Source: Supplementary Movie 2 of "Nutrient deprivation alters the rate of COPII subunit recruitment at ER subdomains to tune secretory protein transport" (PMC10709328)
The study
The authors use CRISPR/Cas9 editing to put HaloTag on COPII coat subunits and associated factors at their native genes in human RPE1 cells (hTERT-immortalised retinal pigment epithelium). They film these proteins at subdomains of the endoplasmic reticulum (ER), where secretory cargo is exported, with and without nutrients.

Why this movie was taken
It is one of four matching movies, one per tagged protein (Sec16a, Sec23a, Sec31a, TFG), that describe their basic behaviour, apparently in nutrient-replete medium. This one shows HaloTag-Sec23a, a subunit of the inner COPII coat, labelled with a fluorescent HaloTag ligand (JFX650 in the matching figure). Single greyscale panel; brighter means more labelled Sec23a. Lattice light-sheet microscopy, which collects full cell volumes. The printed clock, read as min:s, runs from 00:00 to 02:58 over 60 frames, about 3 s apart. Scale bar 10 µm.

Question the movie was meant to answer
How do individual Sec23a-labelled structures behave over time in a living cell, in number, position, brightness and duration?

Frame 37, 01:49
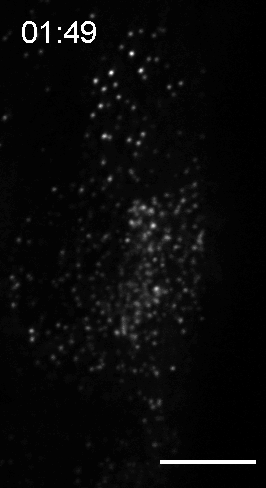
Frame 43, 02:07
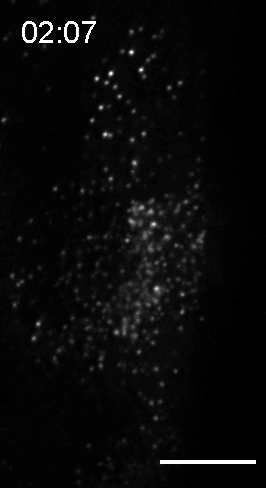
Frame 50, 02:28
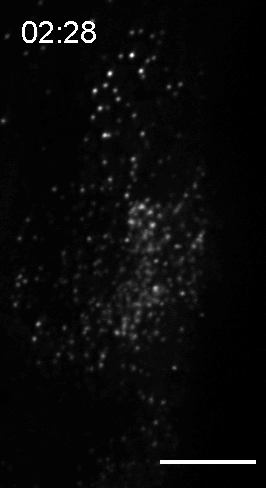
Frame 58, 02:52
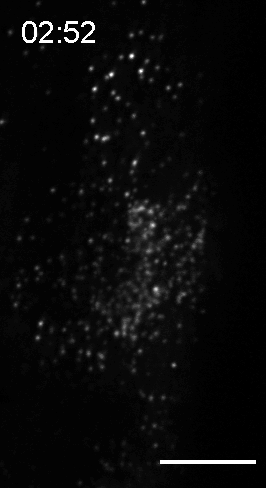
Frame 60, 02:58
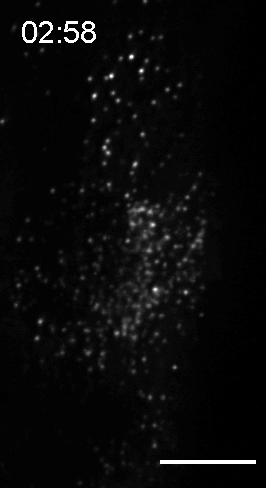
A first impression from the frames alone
A Sec23a-coated structure appears to run nearly 6 µm inward in 15 s, with a stop, without losing its coat. Frames: a site nearly still until 02:13 is gone by 02:16, when the row about 2.6 µm nearer the centre gains about one site's signal. A spot leaves the row at 02:25 and reaches the central edge by 02:28. Known: in the classical scheme, exit sites move locally, and carriers heading for the Golgi uncoat and exchange COPII for COPI before long-range transport. Inference: this is either a whole exit site dragged on its ER tubule, or a detached or tubular carrier that still bears inner coat. Keeping the coat through a run at about 0.9 µm/s would matter for deciding between these models. Identity through the row is uncertain, because a similar site could have swapped places with it.

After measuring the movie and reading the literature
Long-lived coated exit site sprints inward, stays coated
In one cell, one spot of the inner transport coat Sec23a that had been parked for over two minutes left its place, and within 15 seconds a similar coated spot stood about 6 µm nearer the cell centre; this is most likely a whole exit site carried on a sliding ER tubule, a movement another group has already described for related coat proteins.

Exit sites are patches of ER where the COPII coat gathers cargo. Classically they jiggle in place, and carriers leaving them shed the coat. The first reader saw one Sec23a spot apparently run nearly 6 µm inward with its coat on.

What could not be tested comes first. The movie has one colour, so ER attachment, microtubules, Sec16 and cargo are unseen. And at 3 s per frame, identity across the stop cannot be proven.

The event itself, one in one cell, is real. A spot parked for at least 132 s vanishes between frames 45 and 46, while a short row of sites 2.6 µm inward brightens. Between frames 48 and 49 the row dims and a bright spot appears below it, reaching the edge of the crowded zone by frame 50: 5.9 µm in 15 s. The signal match is rough: gains exceed losses by 41% and 26%. Spot brightness is similar before (2119) and after (2212-2349), and the spot stays bright to the end. Drift and splicing are excluded. But another equally bright site, arrived at frame 38, was already in the row, so newcomer and resident could have swapped. Each leg is still a coated displacement of several micrometres.

Fast jumps are not unique to this event. Vanish-and-appear pairs exceed time-shifted controls 18 to 1.2 here and 31 to 6.3 in the Sec31a cell, but not in the Sec16a cell (1 vs 0.3), where planted jumps were found equally well; TFG is weak. The detector did not list the two legs of this event, so it is background, not proof of it. Jumps point inward in 16 of 18 pairs here but only 18 of 31 in Sec31a. A second site appears to travel about 8 µm on the same path with pauses and a reversal.

A spot long-lived before, coated after and moving in bursts behaves like a whole exit site being pulled. That is inference, resting on Westrate et al. 2020: in COS-7, Sec16s and Sec31A sites occasionally travel about 5 µm, mostly Golgi-ward, still on ER tubules. The steps here are faster (about 0.9 against 0.4-0.5 µm/s average maximum), and the Sec16a cell gave no support.

Nothing opened in the source paper reports the motion; its analysis drops sites present at the start or end. Some figures, including images of S4-S6, were not opened. What is new is only an instance with native Sec23a. Sub-second imaging of Sec23a with Sec16a, ER and cargo would decide.

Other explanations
1. Identity swap in the row (newcomer stays, earlier arrival leaves). For: two equally bright sites at frame 46, 3 s sampling. Against: nothing decisive. 40-50%. Compatible with the best explanation; it shortens the longest single run to 3.3-3.9 µm and unties the 132 s parked history from leg 2.
2. Unrelated disappearance and appearance. For: sites do form and dissolve; gains exceed losses by 26-41%. Against: same-interval loss and gain at both legs; jump pairs far above chance in this movie, though that test did not list these two legs. About 5%.
3. Detached coated carrier, vesicular or tubular. For: inward direction, about 0.9 µm/s, no Sec16a jump excess in one cell. Against: at least 132 s parked before leg 1, coat kept at least 30 s after leg 2, reversal in another runner; Westrate's cargo carriers left without coat. About 17%.
4. Focus change or stage drift. Against: shift at most 0.6 px, full volumes collected. About 1%.

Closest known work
PMC7390636 (Westrate et al. 2020; opened). Same: mostly stable COPII spots occasionally travel more than 2 µm, average 4.67 µm (Sec16s, 23 sites) and 5.51 µm (Sec31A, 35 events), 73-74% Golgi-ward, along microtubules, on ER tubules, keeping label. Sec23A puncta stayed ER-associated for 2 min (99.7%). Differs: COS-7, fluorescent-protein fusions, runs quantified for Sec16s and Sec31A only, average maximum velocity 0.4-0.5 µm/s. Left as new: only an instance with natively tagged Sec23a in RPE1, a pause, and steps near 0.9 µm/s.
PMC3261171 (TRAPPC9/p150Glued; abstract only): p150Glued, via Sec23/Sec24, implicated in COPII vesicle transport.
PMC6310809 (large COPII procollagen carriers; abstract only): coated-carrier rival, different cargo.
PMC7322076 (Arabidopsis exit sites; abstract only): different system.

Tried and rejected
Chance pairing tested with time-shifted births and deaths; sensitivity with planted jumps; drift, splice and bleaching checks. The 18 main-movie pairs are not 18 independent runs: some are consecutive steps of one runner, and only 8 exceed 1.4 µm. They omit both legs of this event. General inward transport rejected: Sec31a 18 inward, 13 outward. Lack of Sec16a jumps rejected as proof of carriers: one cell, different geometry, partly functional tag; bright Sec16a sites did move up to 1.5 µm in 15 s. TFG excess not relied on. Movement in z not measured.

